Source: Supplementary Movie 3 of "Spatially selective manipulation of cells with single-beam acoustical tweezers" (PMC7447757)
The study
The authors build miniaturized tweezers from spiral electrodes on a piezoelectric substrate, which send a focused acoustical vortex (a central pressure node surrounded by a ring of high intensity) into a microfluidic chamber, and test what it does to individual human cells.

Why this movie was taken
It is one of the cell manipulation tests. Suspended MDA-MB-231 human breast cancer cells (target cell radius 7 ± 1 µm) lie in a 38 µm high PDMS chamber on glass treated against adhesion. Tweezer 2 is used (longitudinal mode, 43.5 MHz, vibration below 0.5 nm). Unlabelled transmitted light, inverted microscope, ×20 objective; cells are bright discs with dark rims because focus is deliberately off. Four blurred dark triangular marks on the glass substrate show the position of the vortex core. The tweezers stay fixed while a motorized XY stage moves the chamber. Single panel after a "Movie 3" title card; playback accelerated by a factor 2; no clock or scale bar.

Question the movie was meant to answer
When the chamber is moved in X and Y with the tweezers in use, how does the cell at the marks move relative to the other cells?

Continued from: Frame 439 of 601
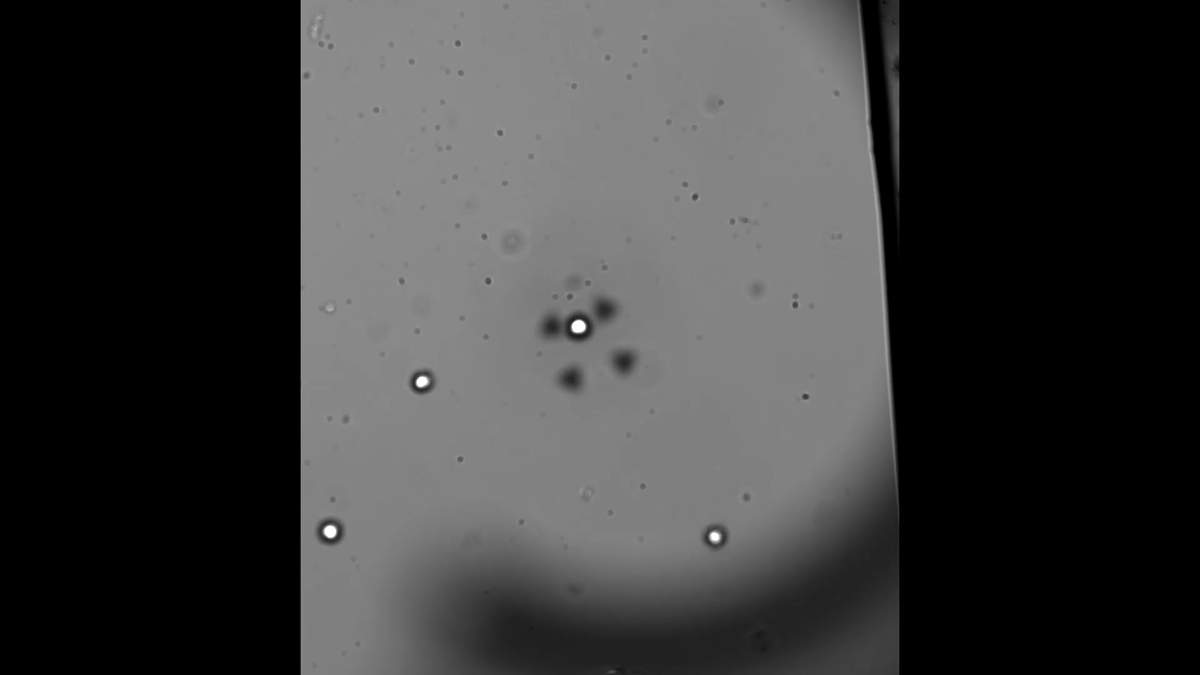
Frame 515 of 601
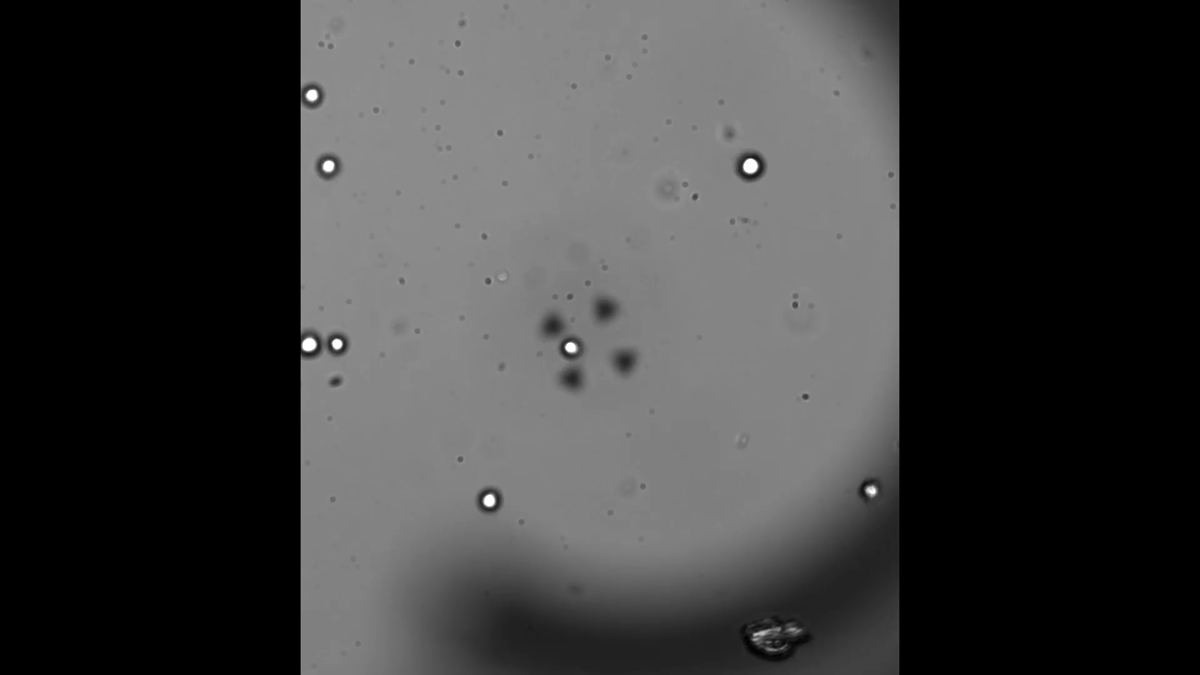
The first MDA-MB-231 cell is released. It first stays held while its neighbours travel back about five to six diameters and pause, so it retraces its last leg. Its spin then stops while the suspension is still nearly at rest, and when the stage reverses it leaves the marks without visible lag and follows each change of direction with its neighbours. Spin and hold end almost together, so the acoustic field was probably switched off; escape by drag is unlikely, because the spin stops before the flow resumes. Its quick release shows that the hold left no lasting attachment. The free cell no longer spins and its outline becomes more circular, perhaps through a small change of height or shape; this does not measure viability.

The formerly free neighbour now lies among the marks, just under a diameter from where the first cell rested. It arrived together with the other cells, so stage steering explains its position; a relative shift of about half a diameter is too small to prove capture. It is probably the next target.

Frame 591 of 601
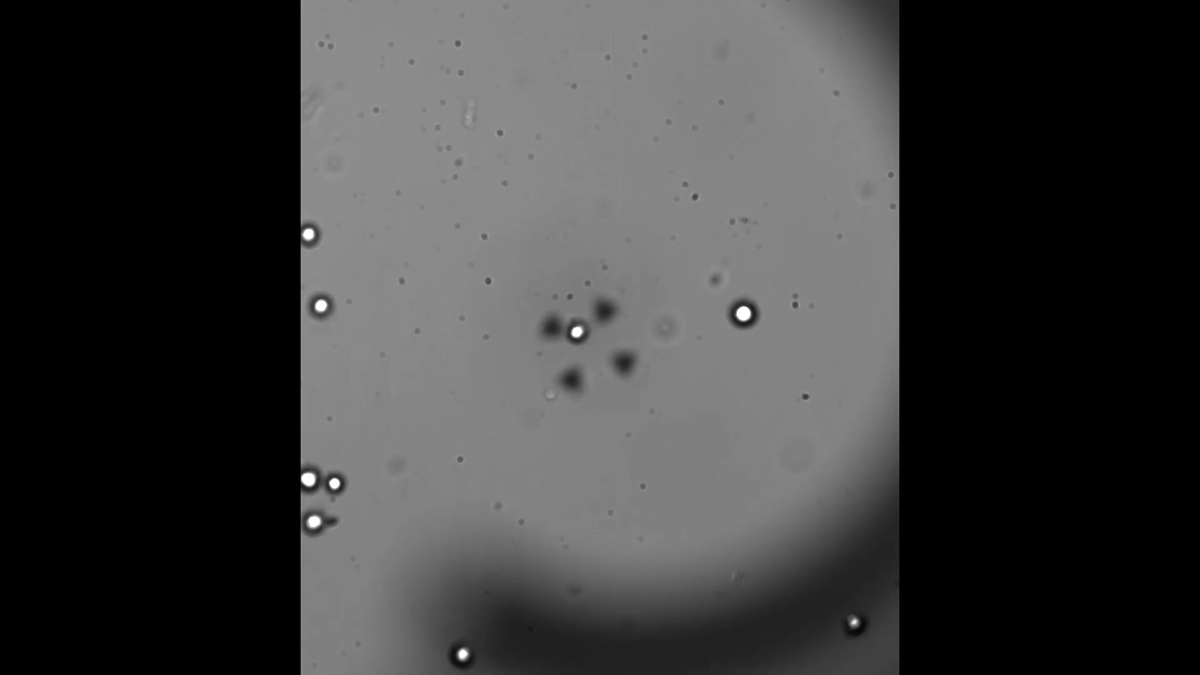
The tweezers now capture the formerly free MDA-MB-231 cell. While the stage and the other cells are almost at rest, it jumps nearly a diameter inward to the place where the first cell was held. Neither fluid drag nor adhesion to the glass explains a move that no neighbour shares, so the field was probably switched back on and radiation force drew the cell to the pressure node. Because it comes so readily, this cell was not firmly stuck when the first cell was led around it.

It then stays while the neighbours drift, pause and stream past, about six diameters in all. It gives way by about a third of a diameter to the first drift, springs back, and shifts slightly again with the last flow. After that first drift it begins to spin in the same sense as the first held cell; while free it kept its orientation. It too rests off-centre near two marks, strengthening the case that the marks are misaligned with the core.

The first cell travels away with the others, so selectivity follows position at the core, not a special cell property. The larger of two close neighbours moves away from the smaller and comes back, so they are probably not firmly attached. The captured cell remains rounded; viability is untested.

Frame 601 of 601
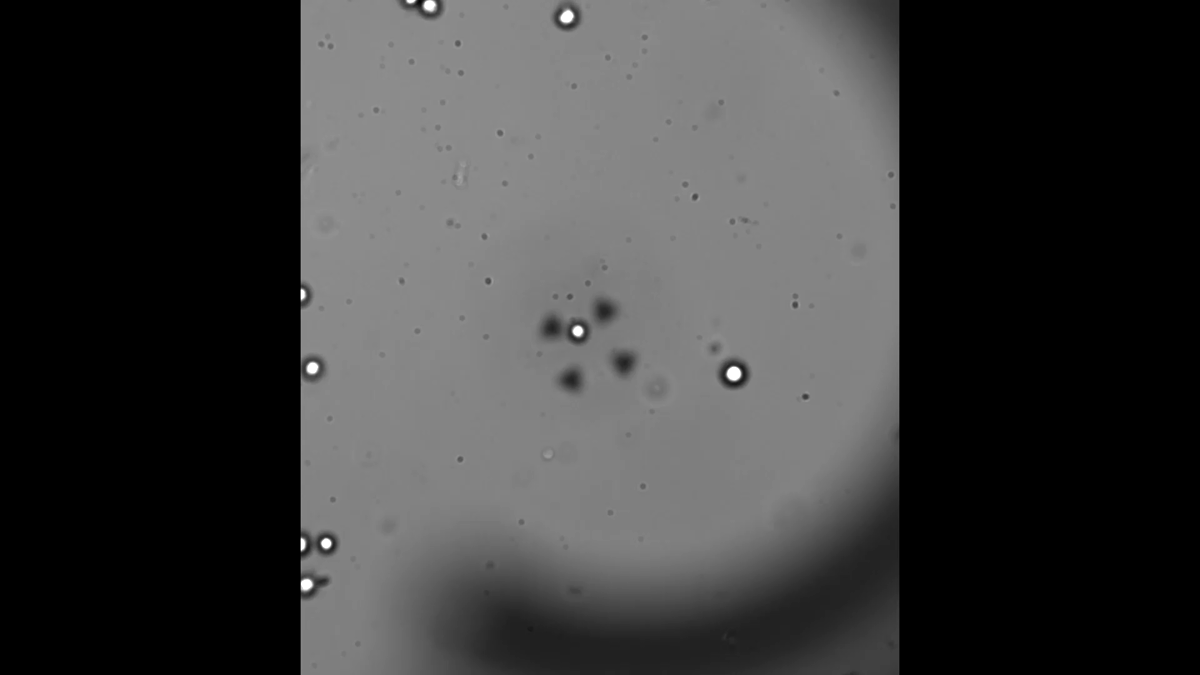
The newly captured MDA-MB-231 cell stays held to the end of the movie, so its trapping withstands continued flow. The other cells travel past by about two and a half diameters, slowing slightly near the end, and further cells enter from upstream; the held cell shifts by no visible amount. Radiation force toward the pressure node evidently still balances drag.

The free cells keep nearly constant spacing, so no neighbour is visibly drawn in or pushed away. This fits a force confined close to the core, although most neighbours are far from it. Their shared movement alone still cannot tell unattached cells from stuck ones. The small dark body against one cell is probably not a bleb: it travelled separately beside a smaller cell before this larger cell drew level with it, so it is more likely debris.

Overall, the movie shows capture, steering around a free cell in a closed square, release, and capture of that free cell while others move with the chamber. It does not show this second cell's release or lasting viability.

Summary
Detached MDA-MB-231 cells stay round and mostly separate, so fluid carries them easily. The vortex probably holds a cell at its low-pressure core by radiation force, which opposes drag when the stage moves the chamber. The title and caption occupy the movie until about frame 209. At frame 211 a round cell sits at the marks; by frame 287 it stays there while neighbours move up to a dozen diameters. It remains held through four right-angle turns by frame 439, shifting about a third of a diameter with the flow, as in a spring-like trap, and its path closes around a free cell near frame 411. While held it spins steadily in one sense. Near frame 471 the spin stops, and the cell then leaves with its neighbours as the stage reverses, probably because the field was switched off. Near frame 519 the formerly free neighbour jumps inward while other cells are almost at rest, and it is still held at frame 601. The same position thus holds two cells in turn. Viability, the field's on/off state and the actual forces are not shown directly.

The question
The cell at the marks stays nearly still in the image while the other cells move with the chamber, so relative to them it is displaced along X and Y. Frames 211–439 answer this clearly for the first cell: it goes once around the free cell, about four and a half diameters away at the closest, and returns relative to it to within a quarter of a diameter. Frames 471–515 add a control, since the cell moves with its neighbours once released. Frames 517–601 repeat the hold with the former free cell, showing that it had not been firmly stuck. Two limits remain: one distant cell slips more than three diameters relative to the free cell during the loop, so the suspension is not a perfectly rigid reference, and no free cell passes closer than about three and a half diameters while another is held, so selectivity at close range is untested.

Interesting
First, both cells spin in the same sense when held, while the free cells followed keep their orientation. The bent body circles five to six diameters out in that sense but turns on itself in the opposite one (frames 211–335), and later escapes. Torque from the vortex or a swirling streaming flow could explain both. Confidence is high for the motions, low for the mechanism and for the body's identity. Tracer beads at several powers, with the field on and off, would separate torque from streaming.

Second, the second captured cell looks smaller than the first (frames 439 and 601), yet rests at nearly the same place. The trap may tolerate natural size variation, such as that from cell-cycle stage. Confidence is low, because height also changes apparent size. Focus stacks, DNA staining and measured escape speeds would help.

Third, two larger cells, far from the core, shift together by over half a diameter relative to a small cell and a dark body beside it (frames 573–591). Different heights in uneven flow could explain this better than cell contact. Confidence is low. Measuring cell height together with speed would test it.

